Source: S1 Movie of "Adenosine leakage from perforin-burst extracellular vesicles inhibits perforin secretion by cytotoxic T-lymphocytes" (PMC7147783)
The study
The authors use high-speed atomic force microscopy (AFM), RNA protection assays and metabolomics to ask how the pore-forming protein perforin, secreted by cytotoxic T-lymphocytes, acts on extracellular vesicles (EVs) from the human breast cancer line MDA-MB-231-luc-D3H2LN, and what the vesicles carry.

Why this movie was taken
It is the control without perforin. EVs from vehicle-treated cells (0.1% BSA, no IFN-γ) were isolated by ultracentrifugation, left to settle on mica, washed and imaged in PBS at room temperature. CaCl2 alone is added; the caption says after 2.6 s, probably playback time (about frame 26), but this is not certain. There is no fluorescent marker: colour shows height, brighter being taller (in the matching 3D version full scale is 70 nm). Single panel, 200 × 200 pixels, 1000 × 1000 nm (5 nm per pixel). Frames were taken at 1 per second and are played at 10 per second; 307 frames, about 5 min. No clock or scale bar is visible.

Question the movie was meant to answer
What, if anything, happens to the shape, height, position and integrity of the EVs when CaCl2 is added without perforin?

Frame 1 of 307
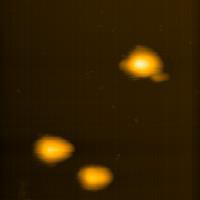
Three extracellular vesicles shed by breast cancer cells sit on mica, each a closed lipid bilayer studded with proteins around a watery lumen that can carry RNA and metabolites. An intact vesicle holds its dome because the membrane seals in its contents and resists spreading, while adhesion to the mica flattens it. All three stand tall, smooth and separate, about 130-200 nm across (the tip broadens them somewhat), with no pits or collapsed centres, so they look intact, although AFM at this resolution cannot rule out small leaks.

The tallest vesicle has a low lobe on one flank and a small, much lower body against another. These could be a smaller attached vesicle, adsorbed protein or a membrane protrusion; one frame cannot tell. The surrounding mica is nearly bare, with only faint specks.

In other work, perforin needs calcium to bind membranes and then assembles into pores. This control leaves perforin out and asks what calcium does alone. Divalent calcium could bridge anionic lipids such as phosphatidylserine to negatively charged mica, flattening or anchoring vesicles, or could promote aggregation. Calcium has probably not yet been added, so this is the baseline for height, shape and position.

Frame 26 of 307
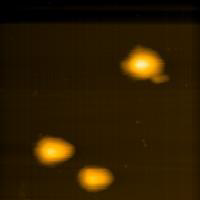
The vesicles hold their sealed, domed form through about 25 s of repeated scanning, so the force of the tip alone neither flattens nor dislodges them. All three keep their outline and relative height. They drift sideways together by up to about 18 nm and return to within a few nanometres of their starting places, which is stage drift rather than movement over the mica. Adhesion therefore looks firm, and the membrane, with its contents, resists the load.

The low lobe and small body beside the tallest vesicle also stay in place, which favours firmly attached material over loose debris, though not any one identity. Faint specks on the mica change from frame to frame, probably small, weakly bound molecules or scan noise.

The sudden drop in apparent height across a band of bare mica is probably a cantilever disturbance as CaCl2 goes in, which fits the caption's timing. Any calcium response has yet to show: the vesicles may have been scanned before the ions reached them.

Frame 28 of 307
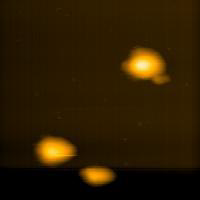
The vesicles come through the likely moment of CaCl2 addition without visible rupture, spreading or detachment. Frame 27 shows repeated swings in apparent height that shift bare mica and vesicles together, which supports the earlier reading of a disturbance from liquid being added rather than a membrane response. The tallest vesicle seems to gain height and its left-hand neighbour to lose it, but a second later both are back near their earlier height and outline. A leaking or collapsing membrane would hardly refill that fast.

The third vesicle now looks lower and narrower, but the mica around it has dropped too, so its height and lower edge cannot be judged until the baseline recovers. The tallest vesicle keeps its lobe and small attached body, so those contacts also withstand the disturbance.

Calcium's arrival time at the membranes is unknown, as mixing may take seconds. So far nothing suggests calcium alone breaches them, though slower flattening or clustering remains possible.

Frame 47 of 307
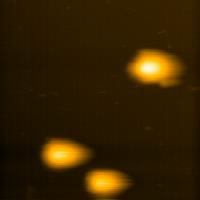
The vesicles remain closed and anchored about 20 s after CaCl2 was probably added, with no sign that calcium alone breaches or aggregates them. The third vesicle is back to its full dome by frame 29, as soon as the mica baseline recovers, so its low, narrow look was part of the disturbance rather than lost contents. All three then hold their height and nearly their outline to about frame 44. They shift together by roughly 30 nm with their spacing preserved, which fits stage drift and means calcium is not drawing neighbours together.

By frame 47 each vesicle gains a tapering tail on the same side while its summit stays tall. Calcium-driven spreading on mica should widen the vesicles in several directions and lower them, so this is more likely the tip losing contact on their downhill side. The small body beside the tallest vesicle is still attached, though partly blurred into that tail. A subtle softening of the membranes cannot be excluded until tracking improves.

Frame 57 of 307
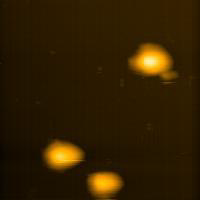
The vesicles still behave as sealed, anchored shells about 30 s after CaCl2 was probably added, with no sign of calcium-driven collapse, fusion or spreading. Their tails are longest near frame 50 and then shrink together until the rounded outlines return by frame 57. A membrane that had spread on mica would hardly retract this way, so this strengthens the earlier reading of poor tip contact.

All three summits read about 2 nm lower than at frame 47, which only brings them back to their heights before the tails appeared. The tip was probably riding slightly high while it tracked poorly, so this is no sign of softening.

The tallest vesicle keeps its lobe and small attached body, now clearly resolved. Between frames 56 and 57 this group appears to jump 35-40 nm away from the other two. The mica specks beside it jump as far and those between it and the lower pair jump partway, so the scan window probably moved while this frame was being recorded; no vesicle slid and none repelled another.

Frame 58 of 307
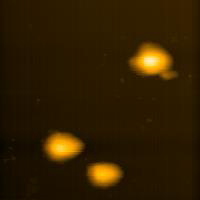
The vesicles stay sealed and anchored, and their apparent separation now reverses. The two neighbouring vesicles shift together by 43-49 nm, the same way and nearly as far as the tallest one had jumped a second earlier, while the tallest now barely moves. Specks on the mica between them make up the remaining part of the same shift. All three vesicles and the substrate have therefore moved by nearly the same amount, as expected if the scan window moved while frame 57 was being recorded and only the part recorded last caught the move. Calcium is neither repelling the vesicles nor drawing them together, and no vesicle has slid over the mica.

All three keep nearly the same summit height and rounded outline, and the third, now clear of the image edge, shows a complete dome with no collapsed side. The tallest keeps its lobe and attached body. A thin streak recurs on the same flank of its left-hand neighbour but fades, probably from brief tip instability or loosely bound surface material; it leaves no pit or lasting deformation that would suggest a breach.

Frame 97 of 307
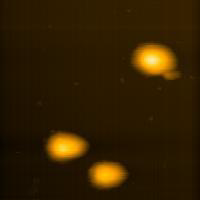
The tallest vesicle is the one that changes: its uneven flank rounds into a smooth dome about 50-60 s after CaCl2 was probably added. Its lobe and pointed side still stand out at frame 71, soften around frames 75-77, and by frame 84 the notch between them has filled outward by about 20 nm. The low lobe may have merged into the main body, or a wrinkled membrane may have relaxed against the mica, perhaps helped by calcium or the scanning tip.

A blunter tip probably contributes, because the other two vesicles also become about 10 nm broader over the same seconds. It hardly accounts for all of it: the notch grows more than any other part of the outline, and the small attached body and mica specks stay distinct.

The tallest summit begins to sink as the notch fills, by a few percent so far, while its neighbours keep theirs. A blunt tip widens an object but does not lower it, so this looks like the vesicle itself settling into a rounder shape. It remains domed, so this is reshaping and not collapse. Its two neighbours stay tall, separate and anchored. The streak on the left-hand neighbour recurs, then clears without leaving a pit, which supports brief tip instability or loose surface material over a breach.

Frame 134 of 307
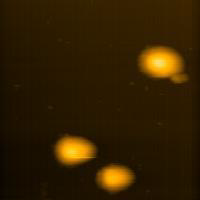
The vesicle with the attached body goes on sinking although it stays closed, while its neighbours hardly change about 110 s after CaCl2 was probably added. Its summit above the surrounding mica falls by another 6-10%, but the small attached body beside it, recorded along nearly the same lines, keeps its height. A baseline or height-scale change would have lowered both, so the vesicle is probably settling or softening under the tip. Its footprint hardly widens and its dome stays smooth, which argues against collapse or marked spreading. A slow loss of contents could look the same.

The loss of its lobe was not a momentary tracking error, since the smooth outline persists, although a lasting change in the tip is still possible. All three vesicles move roughly 40 nm in the same direction with their spacing nearly preserved, which fits stage drift rather than sliding over the mica.

The left-hand neighbour again carries a raised streak by frame 122, still there at frame 134, and it stays on the same flank as the vesicle drifts. This favours something local, perhaps loosely tethered surface protein or soft membrane catching the tip, over random instability. No pit accompanies it.

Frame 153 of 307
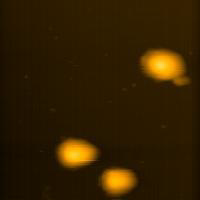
The vesicles still hold as sealed, firmly anchored domes about 130 s after CaCl2 was probably added, so continued exposure to calcium without perforin produces no visible breach, spreading or clustering. All three drift about 15-20 nm the same way, and several mica specks shift with them, which fits stage drift better than sliding. Those specks are probably adsorbed molecules, some bound well enough to persist through many scans. The tallest vesicle keeps its rounded dome and small attached body. Its summit sinks by a further 2-7%, slowly but beyond the scan-to-scan flicker, so the settling or softening seen earlier continues.

The streak on the left-hand neighbour proves intermittent: it is nearly gone by frame 140, returns at 143, disappears at 147 and reappears by 150, always on the same flank. At frame 150 it reaches just past the vesicle's edge. A flexible surface molecule briefly pulled by the tip could do this, as could the tip tracking poorly on that slope. The dome recovers its smooth outline each time, which argues against progressive membrane damage.

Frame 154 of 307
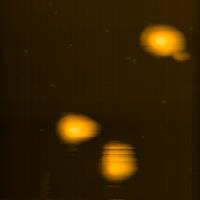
The vesicles stay sealed and anchored while the whole field jumps about 120 nm in one second. The tallest vesicle, its attached body, the left-hand neighbour and most mica specks shift nearly equally, far faster than the earlier drift. The scan window was therefore probably repositioned, perhaps to bring the third vesicle back from the image edge; the vesicles did not slide.

The third vesicle looks about 50 nm longer and banded, but its width and summit height barely change. Its near edge shifts with the others, while its summit and far edge shift only about 75 nm, as does a faint mica feature nearby. This fits a stage still moving as those lines were recorded better than a stretched or spreading membrane, although the next scan must show its round outline returning.

The left-hand neighbour's streak clears again without a pit. One speck between the vesicles shifts relative to its neighbours, probably a weakly bound molecule nudged by the tip.

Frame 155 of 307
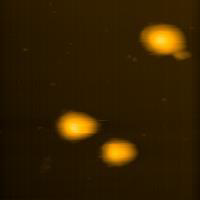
The third vesicle is again a compact, closed dome, so its elongated, banded look one second ago was not stretching or spreading. Its apparent length falls by about 65 nm while its width and summit height barely change. A faint mica feature at a similar scan depth shortens and shifts the same way, as expected if the stage was still settling when those lines were recorded. This confirms the earlier reading: a membrane that had spread over mica would hardly recover like this in a second.

The tallest vesicle and left-hand neighbour shift only about 5-12 nm, so both remain anchored after the window moved, and the small attached body holds on too. The left-hand neighbour's flank streaks return faintly, and a single thin line now reaches about 50 nm onto bare mica. The tip may have briefly pulled a loosely tethered molecule or lost contact; the dome shows no pit. Calcium without perforin still produces no visible breach.

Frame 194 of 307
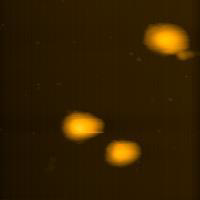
The vesicle with the attached body keeps sinking and is no longer the tallest: its left-hand neighbour overtakes it near frame 170, about 145 s after CaCl2 was probably added. Its summit falls by about 10-18% over these 39 s, against roughly 4% for that neighbour. The nearby mica and the small attached body keep their apparent heights, so the loss belongs to the vesicle. Its half-height outline does not shrink as its neighbours' do, so its peaked dome is becoming a lower, blunter cap.

This could be settling on the mica, softening under the tip or a slow loss of contents, which AFM cannot separate. They may also go together: vesicles spreading on a surface are expected to keep their membrane area and lose volume [PMC7396484]. Calcium, adhesion and repeated scanning could each drive it. There is no hole, rim or sudden step, so it has not ruptured.

The other two vesicles stay closed, separate and anchored. All three shift about 20-25 nm the same way with the mica specks, so this is stage drift rather than sliding. The left-hand neighbour's streak keeps coming and going on the same flank, clearing around frame 175 without a pit, which again favours a local tip-surface interaction over accumulating membrane damage.

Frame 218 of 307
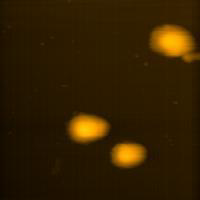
The vesicles still hold as closed, anchored domes about 190 s after CaCl2 was probably added. All three move about 30 nm together with spacing nearly unchanged, and most mica specks follow, which again fits stage drift. The vesicle with the attached body pauses in its descent until about frame 208, then its summit sinks by a few percent more while its half-height outline widens by some 5-10%. Lowering with widening fits a dome settling into a flatter cap better than contents simply draining, though a slow leak is not excluded. Its left-hand neighbour, now clearly taller, also loses a little height.

The small attached body now has a clearer low extension, which persists from about frame 198 and runs out of view. It could be a membrane strand or adsorbed material, but poor tracking at the scan edge could also draw it out, so it is not evidence of leakage.

The left-hand neighbour's streak comes and goes on the same flank and is gone again by frame 218, leaving no pit.

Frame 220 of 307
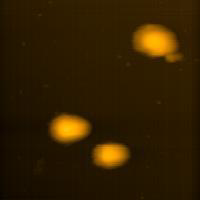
The vesicles remain sealed and anchored while the field jumps about 80-90 nm in two seconds, as it did near frame 154. All three and most mica specks end up displaced by similar amounts. In frame 219 only the vesicle with the attached body, that body and nearby specks have moved, by about 40 nm, while the other two vesicles stay put. This fits a scan window being repositioned partway through a frame rather than one vesicle sliding. The sheared edge of that vesicle and the drop in surrounding mica height both clear by frame 220, leaving a smooth dome with no pit, so neither marks a breach.

The small attached body now lies fully in view and ends only about 90 nm from its start. The extension that seemed to run out of view at frame 218 is therefore a short side lobe, not a long membrane strand. The left-hand neighbour's streak flashes on its usual flank in frame 219, then vanishes, again without visible damage.

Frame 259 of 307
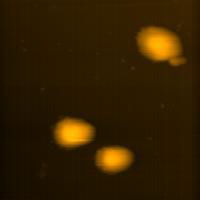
The vesicles remain closed, separate and anchored about 230 s after CaCl2 was probably added, so calcium without perforin still causes no visible rupture or clustering. All three move about 25-30 nm together and several mica specks follow, which again fits stage drift. A few specks appear, vanish or shift against the rest, as weakly bound molecules would.

The vesicle with the attached body stops sinking: its summit stays nearly level, about 25-40% below its starting height. It is still reshaping, because its outline grows more oblique, gaining about 15 nm on the flank where its lobe used to stand and drawing in about 10 nm beside it. The attached body keeps its own height, so the height scale has not changed. A dome that levels off while its outline shifts fits membrane settling into a new shape on the mica better than a continuing leak. Firmer tip contact could have helped press it down. It keeps a smooth dome with no collapsed centre.

The left-hand neighbour's streak returns on its usual flank, most clearly from frame 246, without a pit.

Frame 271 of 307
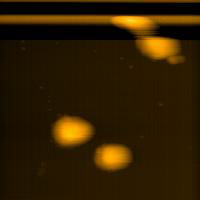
The vesicles remain sealed and anchored about 245 s after CaCl2 was probably added, and the apparent splitting of the vesicle with the attached body is almost certainly not fission or rupture. Its dome holds the same oblique outline and about the same height through frame 269, so its large earlier loss of height has levelled off, as a vesicle that has settled would do more readily than one still leaking. In frame 271 the lower half and attached body are still in place, while the rest appears as a second piece offset by roughly 130-160 nm. Bare mica along the same lines swings sharply in apparent height, so the scan window probably moved, or the cantilever was disturbed, partway through the frame, recording parts of one vesicle at two positions. The next frame must show a single whole dome.

Its two neighbours keep their outlines and nearly all their height, shifting only about 5-10 nm with the mica specks. The left-hand neighbour's streak weakens, returns by frame 269 and clears again without a pit.

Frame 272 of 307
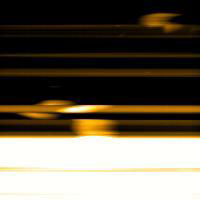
The vesicles cannot be judged for integrity in this second, because the height signal itself fails and takes the bare mica with it. The left-hand neighbour appears as three sideways-offset slices, the third vesicle is cut off, and the lower third of the scan saturates over mica too. A swelling or bursting vesicle would change only its own footprint, so this is probably a violent cantilever or liquid disturbance, with the stage or scan window also moving.

The vesicle with the attached body still shows part of its dome, and the small body remains against it. Recognisable parts of all three are displaced roughly 110-170 nm in a similar general direction, which argues against one vesicle sliding. The single whole dome predicted at frame 271 cannot yet be tested.

This disturbance looks stronger than that near frames 26-28. The caption's timing still favours calcium addition then, but liquid may have been added now, so the elapsed calcium times in earlier notes remain provisional.

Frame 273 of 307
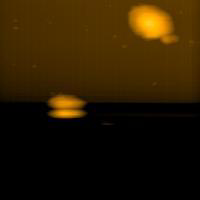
The vesicle with the attached body comes through the disturbance as a single closed dome, which confirms that its apparent splitting at frame 271 was a scan fault and not fission. Its smooth, oblique outline is about 220 nm long with no pit, and the small body is still attached, so this contact and the vesicle's adhesion to mica survived. Specks are resolved again on the surrounding mica. The mica also reads higher here than lower in the scan, so the summit height cannot yet be used to judge settling or leakage.

The left-hand neighbour shows only its upper part, about 190 nm wide, as two slices that line up, unlike the offset slices at frame 272. The rest of it and the whole third vesicle are missing because apparent height drops across the full width of the scan, bare mica included. This is probably continuing cantilever or liquid disturbance, and it is not evidence of rupture or detachment. Both need a later scan with a stable baseline.

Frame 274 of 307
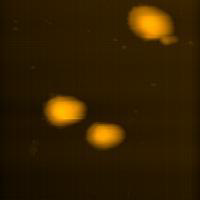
All three vesicles come through the disturbance as whole, closed domes, still separate and anchored to the mica. The left-hand neighbour, seen only as two slices a second ago, is again one continuous dome about 210 nm wide, and the missing third vesicle is back beside it, about 195 nm wide, with no pit or collapsed side. Ruptured or detached vesicles would hardly reappear intact within a second, so this confirms that the height signal failed, not the membranes.

The vesicle with the attached body keeps its outline and moves only a few nanometres, as do nearby mica specks. Its summit reads lower than at frame 273, but the mica around it has dropped too, so this is probably baseline recovery rather than leakage. The left-hand neighbour's streak returns on its usual flank, so whatever catches the tip there survived.

If liquid was added during this disturbance, any slower calcium response could still follow.

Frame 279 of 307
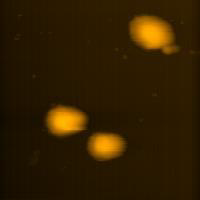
The vesicles stay sealed, domed and anchored in the five seconds after the disturbance, so whatever jolted the system left no visible delayed collapse, spreading or clustering. With the mica baseline now nearly even, heights can be compared again. The vesicle with the attached body has the height it had just before the disturbance, and neither it nor its slightly taller left-hand neighbour has sunk since frame 274. Its earlier loss, some 30-40% of its starting height, is therefore lasting, but it is no longer progressing and the jolt did not add to it. That fits a vesicle settled in a flatter shape, though contents lost earlier would leave the same picture.

At frame 278 the vesicle with the attached body loses the top of its dome along a straight line. One second later it is whole again, and all three vesicles and most mica specks have shifted about 45 nm together. The scan window probably moved partway through that frame and skipped a strip of the vesicle, so the membrane was not cut.

The small attached body holds on. The left-hand neighbour's streak varies but stays on its usual flank, with no pit, as before.

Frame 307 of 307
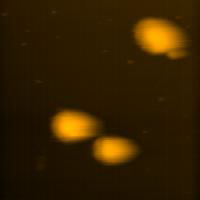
The vesicles end the movie as closed, domed, separate shells, about 280 s after the caption's likely CaCl2 addition and 30 s after the later disturbance. Calcium without perforin has therefore caused no visible rupture, collapse, fusion or detachment. All three shift about 30-35 nm with the mica specks, which fits stage drift.

By frame 302, and more clearly at 307, each vesicle gains a tail of about 40 nm on the same side, while its opposite edge and summit hold. Specks also look drawn out in that direction, so poor downhill tip contact, as near frame 50, explains this better than spreading. The tail only finishes closing the gap between the two neighbours. Their centres had already come to read about 20 nm closer along one axis, mostly in steps when the scan window moved, so this is mainly image geometry and broader outlines; a true shift of 5-10 nm is not excluded.

The small attached body holds on, and the left-hand neighbour's streak fades into its tail without a pit. The largest vesicle ends smoother and 30-40% lower than it began, its neighbours about 10-20% lower. AFM cannot say whether settling, softening or small leaks did this. Lasting adhesion and intact domes give the baseline for judging perforin, and so does this slow sinking: loss of height alone does not mark a pore.

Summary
Three closed vesicles from breast cancer cells adhere to mica. Each membrane encloses its contents and holds a dome against adhesion and repeated tip loading. During the first 25 s they keep their height and place. A height disturbance at about 25-27 s probably marks CaCl2 addition, and all three recover their domes within seconds. The tails at about 45-52 s retract, and an apparent separation at 56 s is undone by 57 s as the scan window finishes moving, so neither was membrane spreading or sliding.

Between about 72 and 83 s, the tallest vesicle's uneven flank fills into a smooth dome. From then on its summit sinks slowly, passes below its left-hand neighbour near 170 s and levels off after about 220 s, some 30-40% lower than it began, while the small body attached to it keeps its height. Its neighbours lose only about 10-20%, mostly later. The jumps at about 153 and 218-219 s carry the vesicles and most mica specks together, as a moved scan window would. A stronger disturbance at 270-272 s seems to split or erase vesicles, but all three are whole by 273 s. Shared tails return near the end (301-306 s), most likely poor tip contact, and the vesicles finish separate and anchored.

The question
Without perforin, the vesicles keep their positions on mica and their visible integrity: none ruptures, collapses, fuses or detaches. Shape does change: one vesicle loses its lobe and about a third of its height, and the others flatten less. Calcium cannot be shown to cause this, because repeated scanning and adhesion act throughout. Frames 1, 58, 155 and 307 show persistence, and frames 271-274 show that the apparent fission was a height-signal fault.

The study's perforin movies show what a burst looks like: a hole opens within seconds and leaves a low rim or flat patch, which never happens here. In one of them a vesicle first sinks by more than half and then opens. Slow sinking also occurs in this control, so the hole, and not lost height, is the better sign of perforin.

The movie answers the question partly. It is clear on gross breakage, but weaker on softening and small leaks. When calcium arrived is uncertain, because frames 271-273 could also mark a liquid addition. Only three vesicles are seen, with no separate calcium-free control of the same length.

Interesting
1. The tallest vesicle loses its lobe between frames 73 and 84. A smaller attached vesicle may have merged, or wrinkled membrane relaxed. Reshaping is likely, because the filled notch persists when the other vesicles' outlines narrow again after frame 155; fusion is uncertain, and a blunter tip probably contributes. Test with membrane- and content-mixing dyes, calcium-free buffer and fresh tips.

2. The same vesicle sinks by about a third over roughly 150 s while its half-height outline widens. My confidence that the lowering is real is high, since the mica and the attached body keep their heights and a blunt tip does not lower a summit; my confidence in the cause is low. Calcium bridging anionic lipids to mica, softening, scanning force or slow leakage could contribute. Vesicles spreading on a surface are expected to keep membrane area and lose volume, and higher imaging force lowers their apparent height [PMC7396484]. Test with force curves, rigid reference particles, and chelator or magnesium controls.

3. One vesicle carries a recurring streak on the same flank, while another keeps a small attached body throughout. The streak may be a flexible surface protein or a soft membrane patch; the body may be a tethered vesicle or protein aggregate. Both are confidently local, but their identities are unknown. Test by rotating the scan direction, gentle protease treatment and correlative antibody or lipid labelling.

